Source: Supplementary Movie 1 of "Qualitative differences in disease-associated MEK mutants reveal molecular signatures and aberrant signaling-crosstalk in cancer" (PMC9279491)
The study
The authors compare wild-type MEK1, the kinase that phosphorylates and activates ERK, with MEK1 point mutants found in cancers or in RASopathies (congenital developmental disorders). They use structural, biochemical, cell-imaging and gene-expression methods.

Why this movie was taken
It is the wild-type control of a set of three; the other two movies show cells with the mutants F53S (RASopathy) and K57N (cancer). Human HEK293 cells stably express HA-tagged wild-type MEK1, which is not visible here, and ERK1 fused to GFP (green), so green brightness shows where ERK1-GFP is in each cell. The cells were stimulated with the growth factor EGF (5 ng/ml) and filmed live by fluorescence microscopy. Single panel, 20 frames, one every 90 s; the printed clock (min:s) runs from 00:00 to 28:30. The exact moment of EGF addition relative to 00:00 is not stated. There is no scale bar in the frames. The authors measured nuclear fluorescence as a percentage of whole-cell fluorescence.

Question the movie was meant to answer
How is ERK1-GFP distributed between nucleus and cytoplasm in cells with wild-type MEK1, and does this change, and when, during EGF stimulation?

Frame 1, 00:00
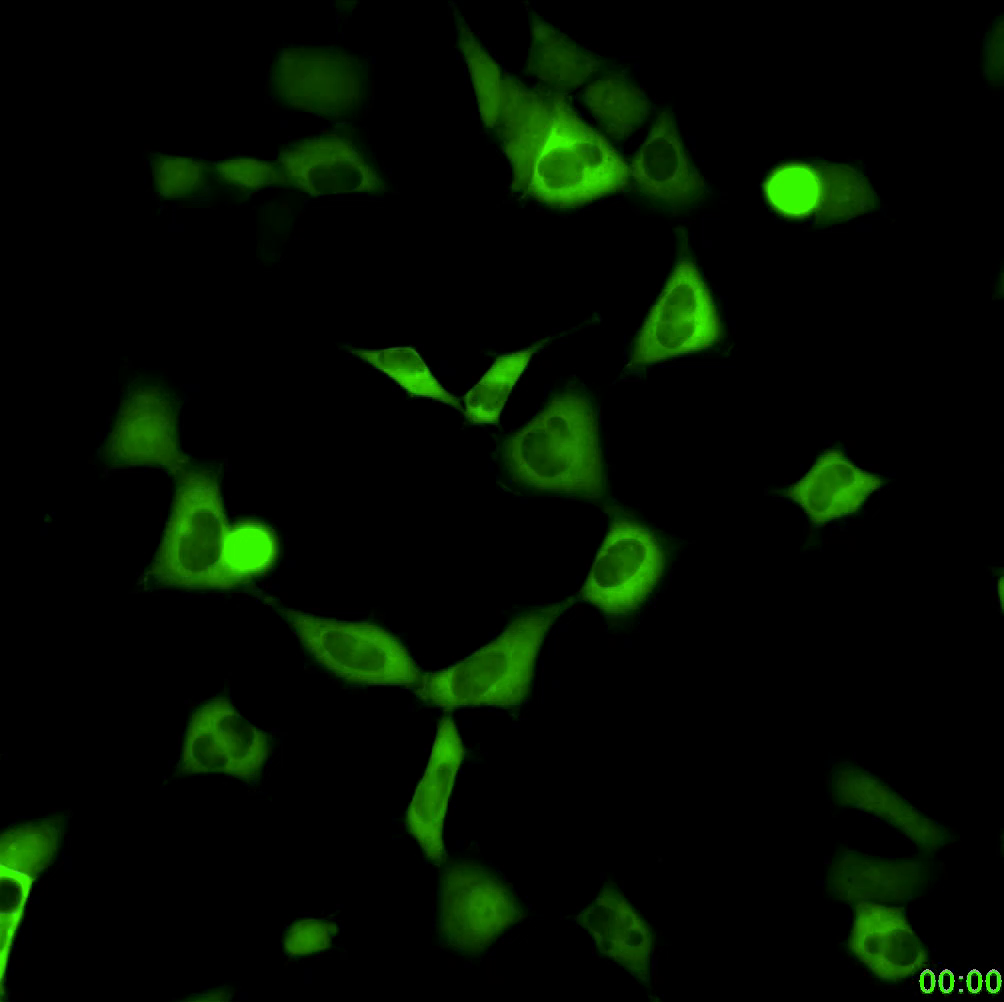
In these HEK293 cells, ERK1-GFP is at the end of a relay: EGF binds its receptor, Ras and RAF become active, RAF phosphorylates MEK1, and MEK1 phosphorylates ERK. From other work, inactive ERK is held largely in the cytoplasm, partly by binding MEK, which a nuclear export signal keeps out of the nucleus. Phosphorylation loosens that hold, and ERK passes through the nuclear pores within minutes to reach transcription factors and other nuclear targets. ERK1-GFP therefore reports ERK location, not its phosphorylation directly, and this movie tests how wild-type MEK1 governs that location under EGF.

At 00:00 most cells whose nucleus can be made out keep ERK1 mainly in the cytoplasm, so their nuclei, some lobed or apparently paired, stand out as darker ovals. This fits a resting pathway, or one EGF has not yet visibly moved; the time of addition is unknown. The nuclei are not empty: they probably hold some ERK1, though cytoplasm above and below also contributes light. Expression varies between cells, so the nuclear share within each cell matters more than its brightness. A few dimmer, evenly lit cells show no clear nuclear boundary, perhaps because they are out of focus, and the saturated round cells, possibly mitotic or dying, cannot be scored.

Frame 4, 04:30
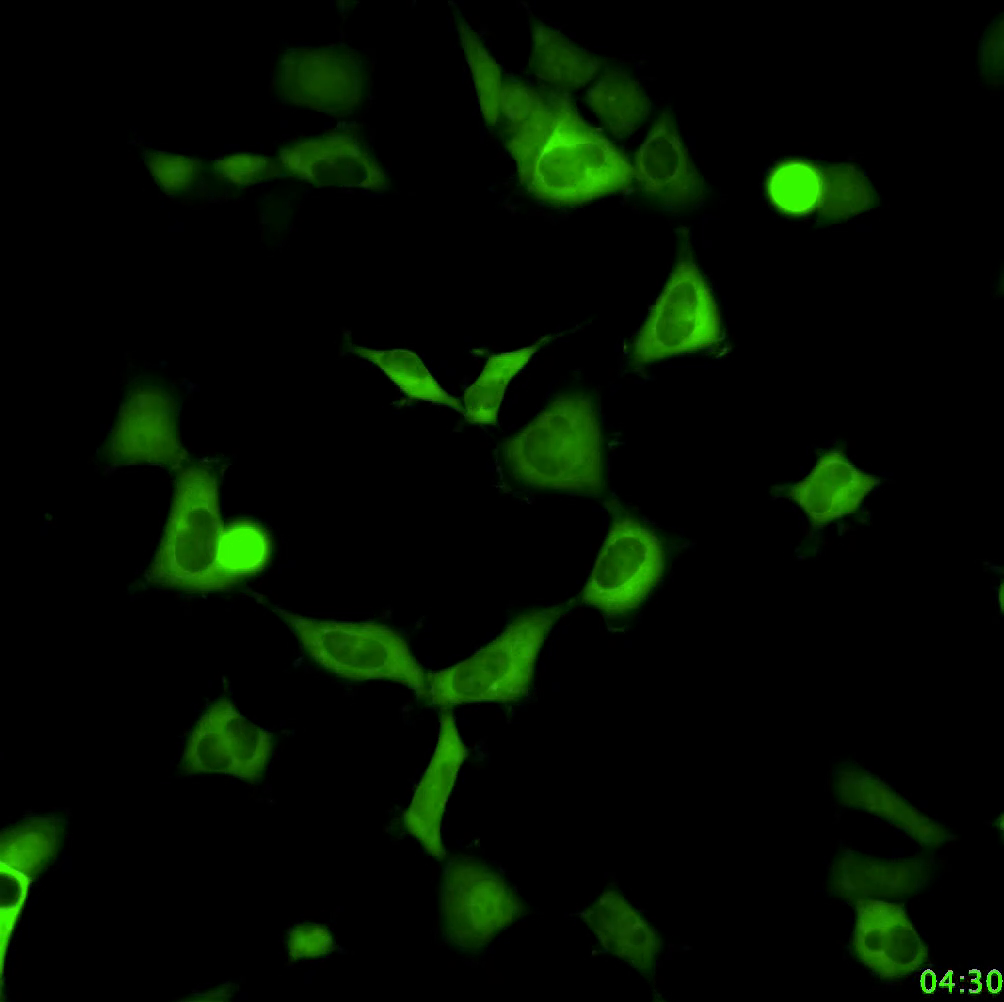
ERK1 is beginning to enter the nucleus, which suggests that the EGF signal has now passed through wild-type MEK1 in some of these cells. Nuclear signal relative to the whole cell is flat from 00:00 to 03:00 and first rises at 04:30. The rise is strongest in the large cell with the lobed nucleus, the bright cell in the upper cluster and that cell's right-hand neighbour, and slight in some chain cells. Phosphorylated ERK1 is probably being released from its cytoplasmic anchors and accumulating inside, but these nuclei have not overtaken the cytoplasm. Cells differ: the one touching the saturated round cell and the paired-nuclei cell still exclude ERK1 about as strongly as at 00:00, perhaps because they signal later.

Small ruffles or protrusions appear on the spindle and lobed-nucleus cells by 03:00, one frame before the nuclear shift, and are larger and more widespread by 04:30, notably on the star-shaped cell. EGF drives such actin remodelling in other cells through PI3K and Rac, so this independently suggests that the receptor is active, although basal motility could contribute. A focus change could soften nuclear contrast, but the nuclear outlines remain visible.

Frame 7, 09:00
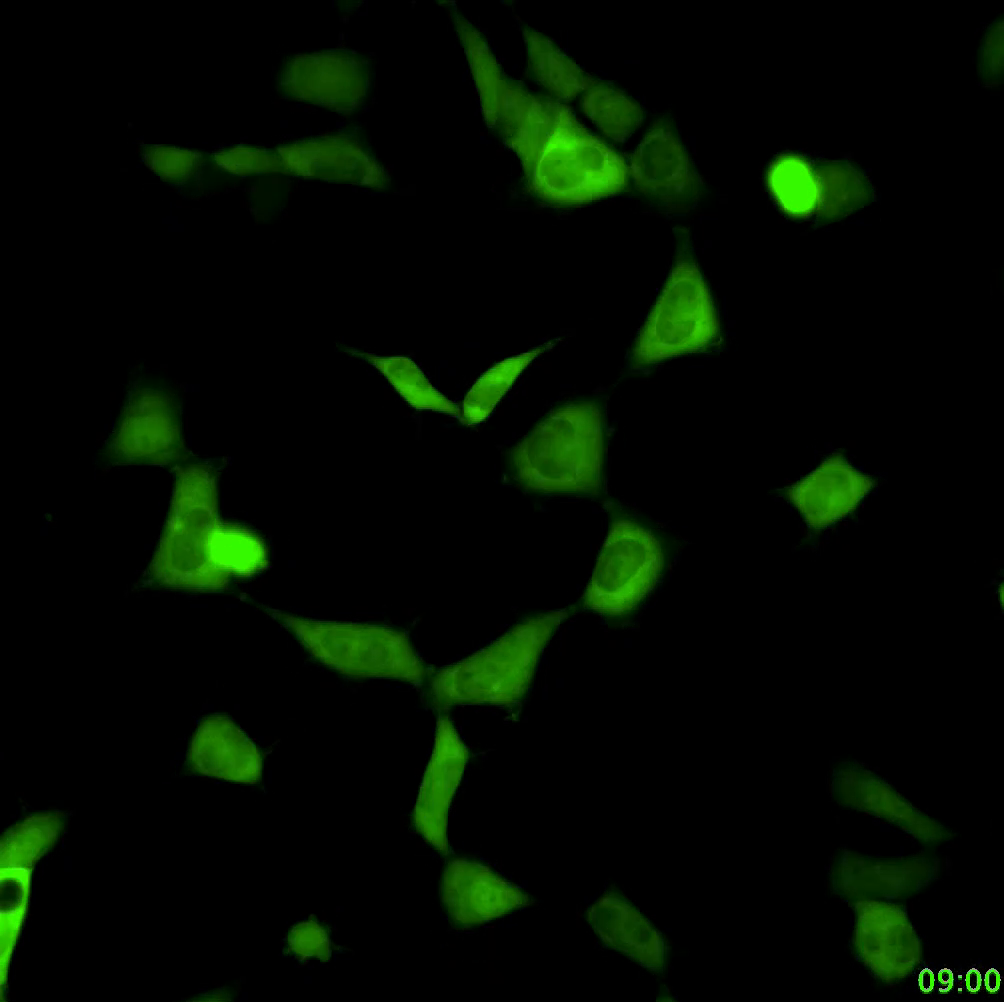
The nuclear pulse of ERK1 now rises, peaks and begins to reverse. The largest step comes between 04:30 and 06:00, when the star-shaped cell, the paired-nuclei cell, several chain cells and the cell touching the lower saturated cell lose most of their nuclear contrast; the peak is at 06:00-07:30. Active MEK1 is probably phosphorylating ERK1 faster than phosphatases reverse it, freeing ERK1 to cross the pores. Many nuclei reach roughly cytoplasmic brightness. In several dim, evenly lit cells the nucleus briefly becomes visible as the brighter compartment at 06:00-07:30, including the cell at the top left, the two above the lower-right double-nucleus cell and the one above the chain's left end. These cells respond too, and in them nuclear ERK1 probably overtakes the cytoplasm. Timing varies: the lower-right double-nucleus cell is still dark inside at 06:00 and fills at 07:30.

By 09:00 nuclei are outlined again in the bright cluster cell and its right-hand neighbour, the lobed-nucleus cell and the spindle cells, so ERK1 is already starting to return to the cytoplasm in several cells. Sharper focus may add to the contrast.

The very bright cell at the lower left edge keeps a round, almost empty compartment, probably a vacuole. A second, less dark oval below it, more like a nucleus, fills from 04:30.

Meanwhile the ruffles retract, and the star-shaped and paired-nuclei cells become more compact. Both saturated round cells start to elongate, as a mitotic cell does at anaphase.

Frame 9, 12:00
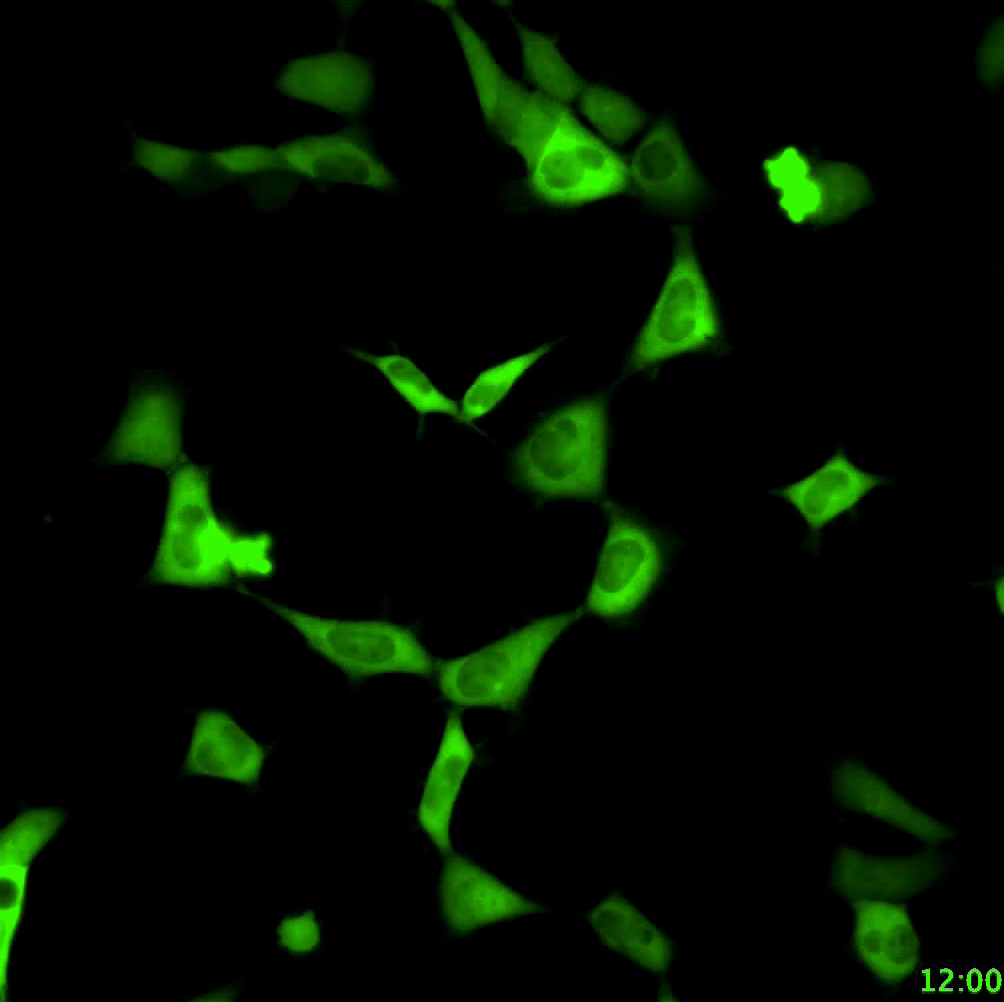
ERK1 keeps leaving the nucleus, so the nuclear phase of this EGF response was a pulse of minutes. The return that began in several cells by 09:00 is now widespread: nuclei darken relative to their own cytoplasm by 10:30 and clearly by 12:00 in the chain cells, the star-shaped cell, the spindle pair and the paired-nuclei cell. The cell beside the lower saturated cell joins them. In the dim cells the bright nuclear centres fade back to near-even signal. Sharper focus probably exaggerates the outlines, but it cannot explain nuclei losing signal in cells where they had been the brighter compartment.

Probably, receptor and RAF inputs are weakening, so wild-type MEK1 activates less ERK while phosphatases already present keep dephosphorylating it. In HeLa cells given EGF, ERK feedback on RAF or SOS can act within 5-25 min, while newly induced DUSPs need more than 40 min (PMC3774369), so new phosphatase synthesis is unlikely to drive so early a decline. In other cells, MEK shuttling helps carry inactive ERK out.

Both saturated cells are dividing. Each develops a waist across its middle at 10:30, which narrows by 12:00 while blebs form mainly at the two ends. Blebs at the poles are known from other dividing cells, where they are thought to relieve pressure as the furrow closes (PMC8065111). The small isolated cell also keeps changing its surface bulges, but does not divide.

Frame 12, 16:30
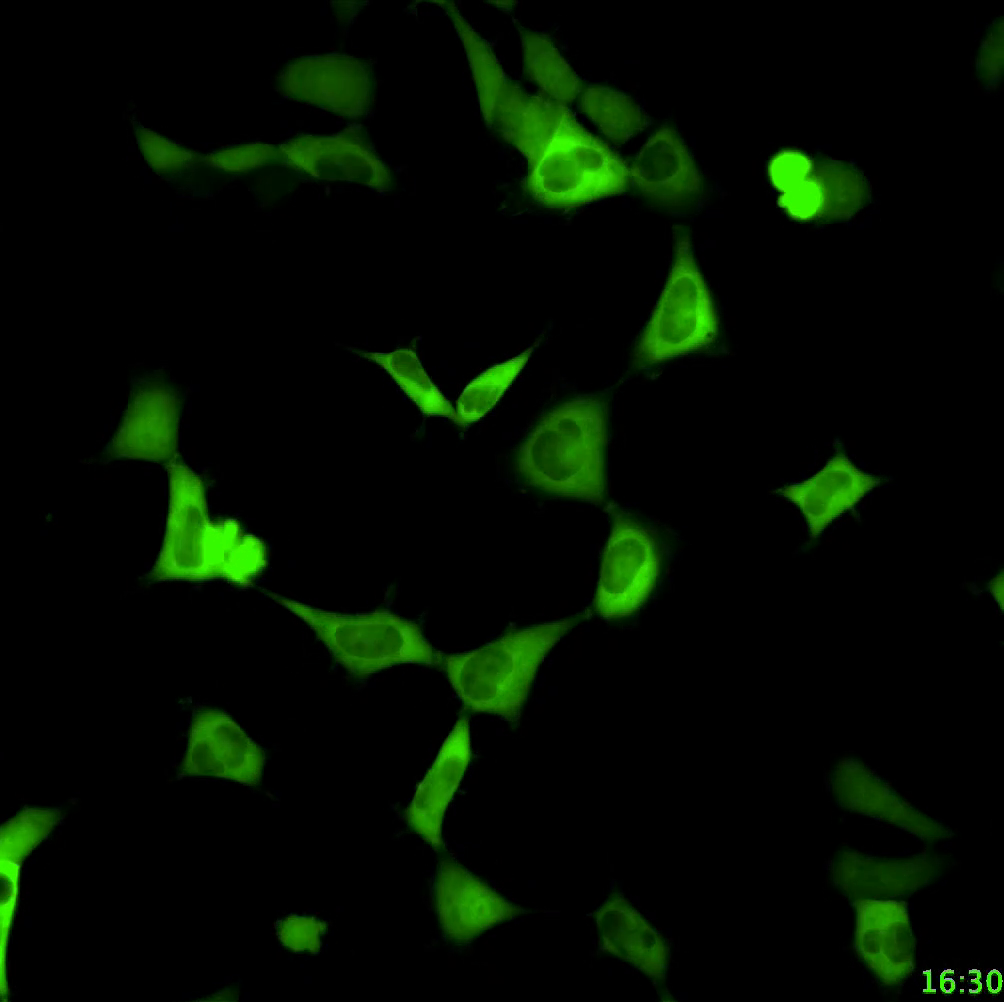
ERK1 export is finishing, and the cytoplasm is again its main location in most cells with a clear nucleus. Nuclei darken a little further against their own cytoplasm until about 15:00, notably in the chain cells, and the paired-nuclei cell to their left, weakly outlined at 12:00, again shows two distinct dark nuclei. This decline takes about 7-9 min from the 06:00-07:30 peak, unlike the abrupt entry within one or two frames. Probably the fall in active MEK1 is gradual, and phosphatases and export need time to clear the nuclear pool. The nuclei still hold some signal, so low ERK activity could persist; location alone cannot exclude it. The dim cells, whose bright nuclei have faded, are near-even again and hard to score; the lowest chain cell keeps a bright centre, as at 00:00, which its thickness may explain.

Both saturated cells reach the end of furrowing. The upper one is deeply pinched at 13:30 and then rounds up as two smooth daughters. The lower one is cleft into two masses at 13:30 and 16:30, with blebs subsiding, and one daughter leans against its non-dividing neighbour. Neither can report ERK1 location, because their signal is saturated.

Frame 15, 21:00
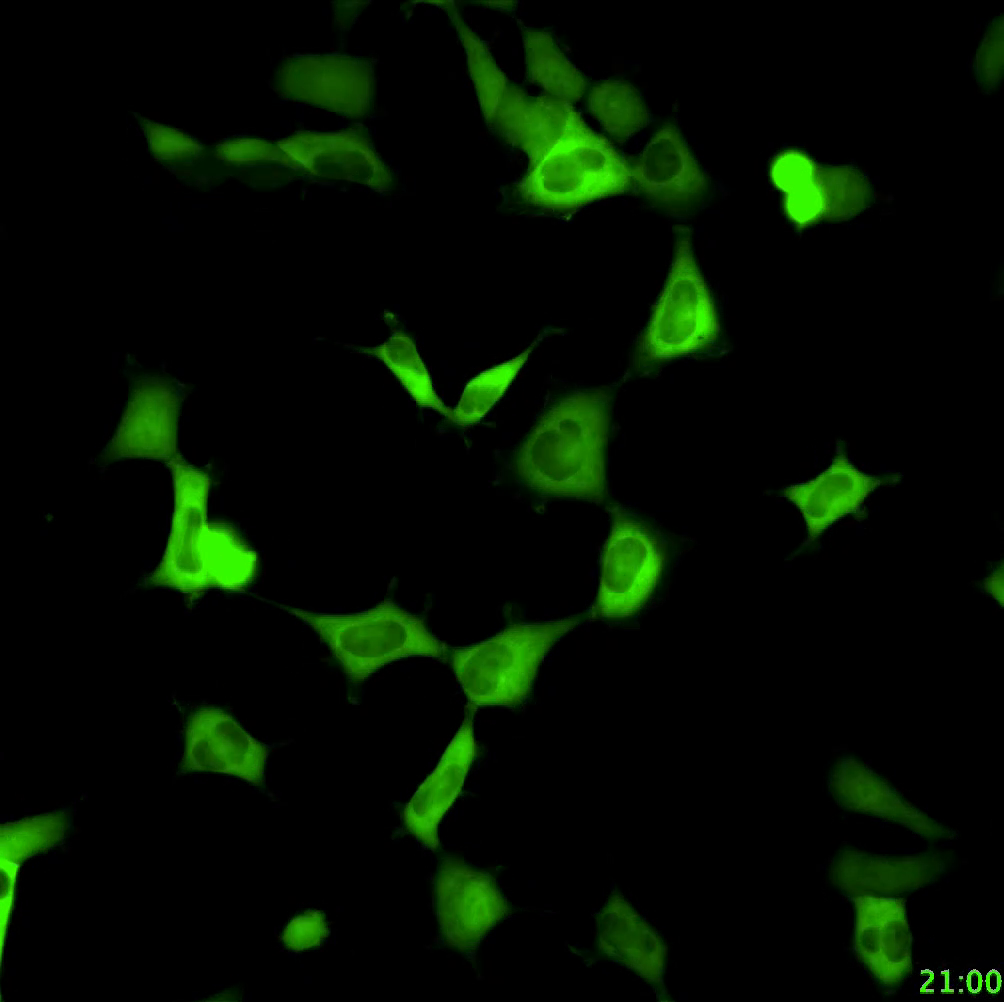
ERK1 distribution has reached a near-steady state: it stays mainly cytoplasmic, and no second wave of nuclear entry appears. Nuclei in the chain cells, the spindle pair and the cell beside the lower saturated pair remain darker than their own cytoplasm, with little further change. Probably import and export are again balanced, with phosphatases matching whatever activity wild-type MEK1 retains. The remaining nuclear signal could include exchanging inactive ERK1, so it does not prove continued signalling. The lowest chain cell keeps the bright centre it already had at 00:00, so this is not new nuclear entry; cell thickness could explain it.

Small protrusions, already reappearing from about 10:30-13:30, are now more widespread at the edges of the spindle, chain and star-shaped cells while ERK1 stays out of the nucleus. This edge activity therefore need not track nuclear ERK1, and could reflect basal motility or residual receptor signalling.

The two daughters of the upper saturated cell stay round and touching, with a lasting waist between them. The lower daughters come to lie against each other and their cleft is no longer visible by 19:30. Because they had been cleft, this probably reflects overlap of two saturated, flattening cells, although a furrow that failed and reopened cannot be excluded.

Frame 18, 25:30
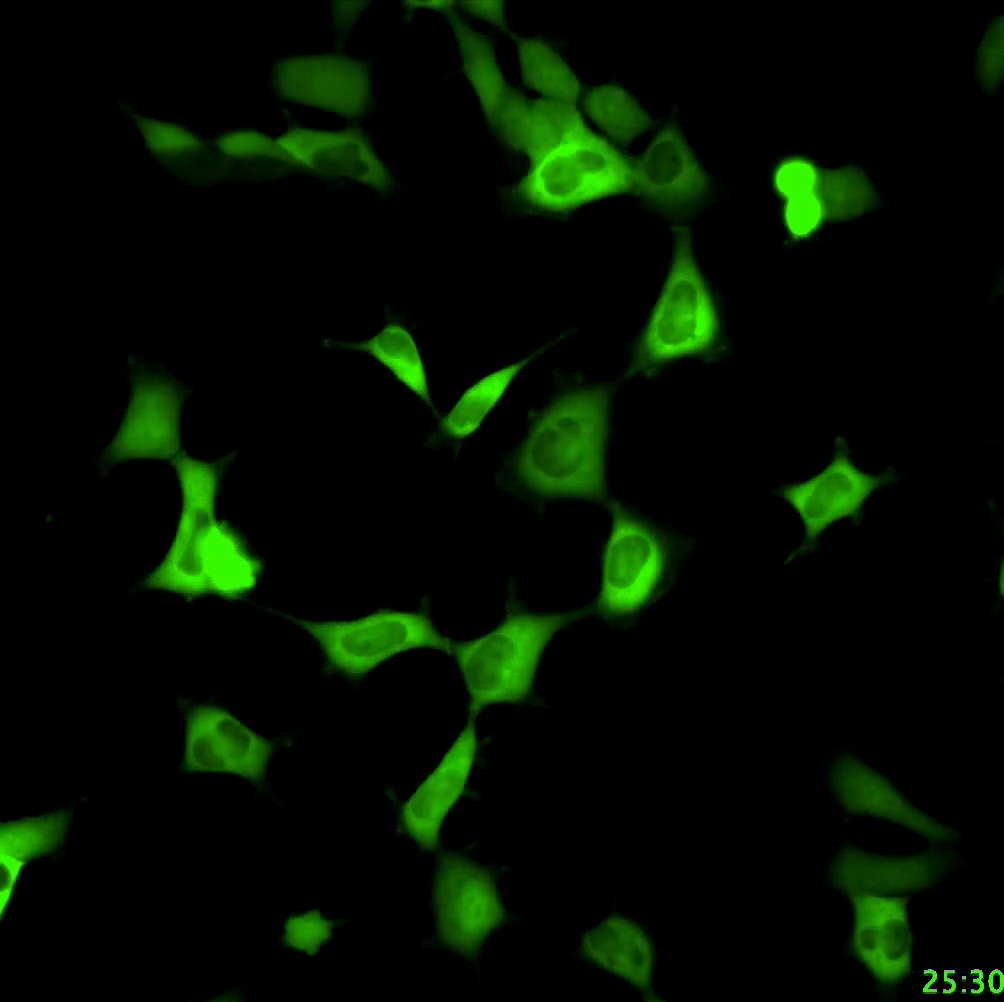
ERK1 stays mainly cytoplasmic, so the balance reached by about 15:00-16:30 now holds for several more minutes with no second wave of entry. Nuclei in most chain cells, the cell beside the lower daughter pair and the paired-nuclei cell remain darker than their own cytoplasm. EGF was not visibly removed, so the pathway has probably adapted through receptor internalisation, ERK feedback on upstream components and phosphatases, which are known from other cells. A low level of MEK1 activity could still persist. The leftmost chain cell loses a little nuclear contrast, but it also narrows, so thicker cytoplasm over the nucleus could explain this.

Cell shape keeps changing without ERK1 re-entry: the left spindle cell thins its link to its partner and keeps a long process on its far side, which suggests ongoing adhesion and actin turnover.

The upper daughters remain joined or touching, and the one farther from the cleavage plane's first bleb site lengthens and begins to put out a fine process at its free end, as daughters do when they respread. The lower pair forms one bright mass with an uneven outer edge, consistent with continuing surface movement as it settles on its neighbour.

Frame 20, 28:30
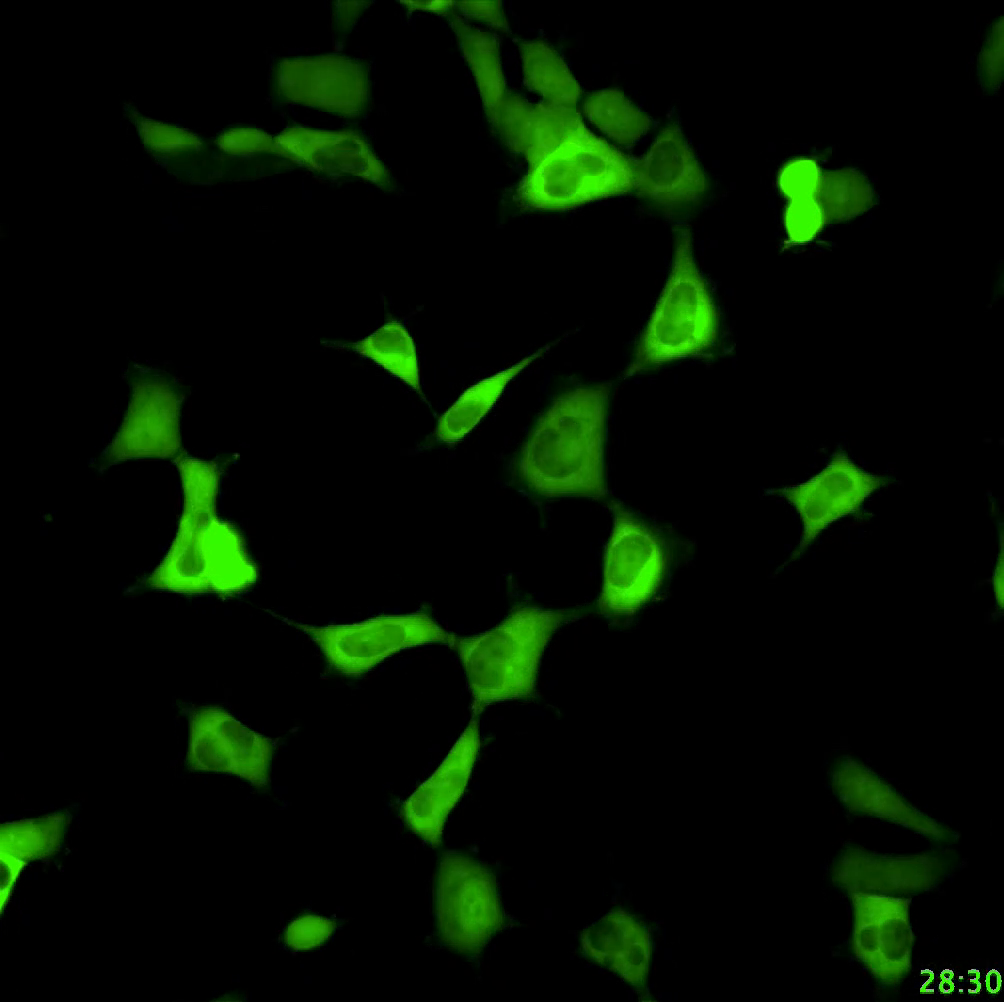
ERK1 remains mainly cytoplasmic to the end of the movie, and no second wave of nuclear entry follows the early pulse. Nuclei in most chain cells, the paired-nuclei cell and the cell beside the lower daughter pair stay darker than their own cytoplasm. The right spindle cell's nucleus becomes more distinct by 28:30, which could reflect further ERK1 export or the cell's changing shape. With wild-type MEK1, ERK1 therefore entered mostly by 06:00, peaked at 06:00-07:30, was largely back in the cytoplasm by about 15:00, and then stayed out. Probably feedback and phosphatases hold ERK activity low, though location cannot show that it is zero.

The cells keep remodelling: the star-shaped cell shortens one process and extends another, and the small isolated cell loses its bulges between 27:00 and 28:30 and becomes a smooth oval, so its surface blebbing can pause or reverse.

The daughters of the upper saturated cell lengthen and put out fine processes at both far ends, so they are beginning to respread after division. They still touch, and any remaining bridge between them is hidden by saturation. The lower pair smooths again beside its neighbour; its cells cannot be told apart now, but the earlier cleft makes two daughters the better reading.

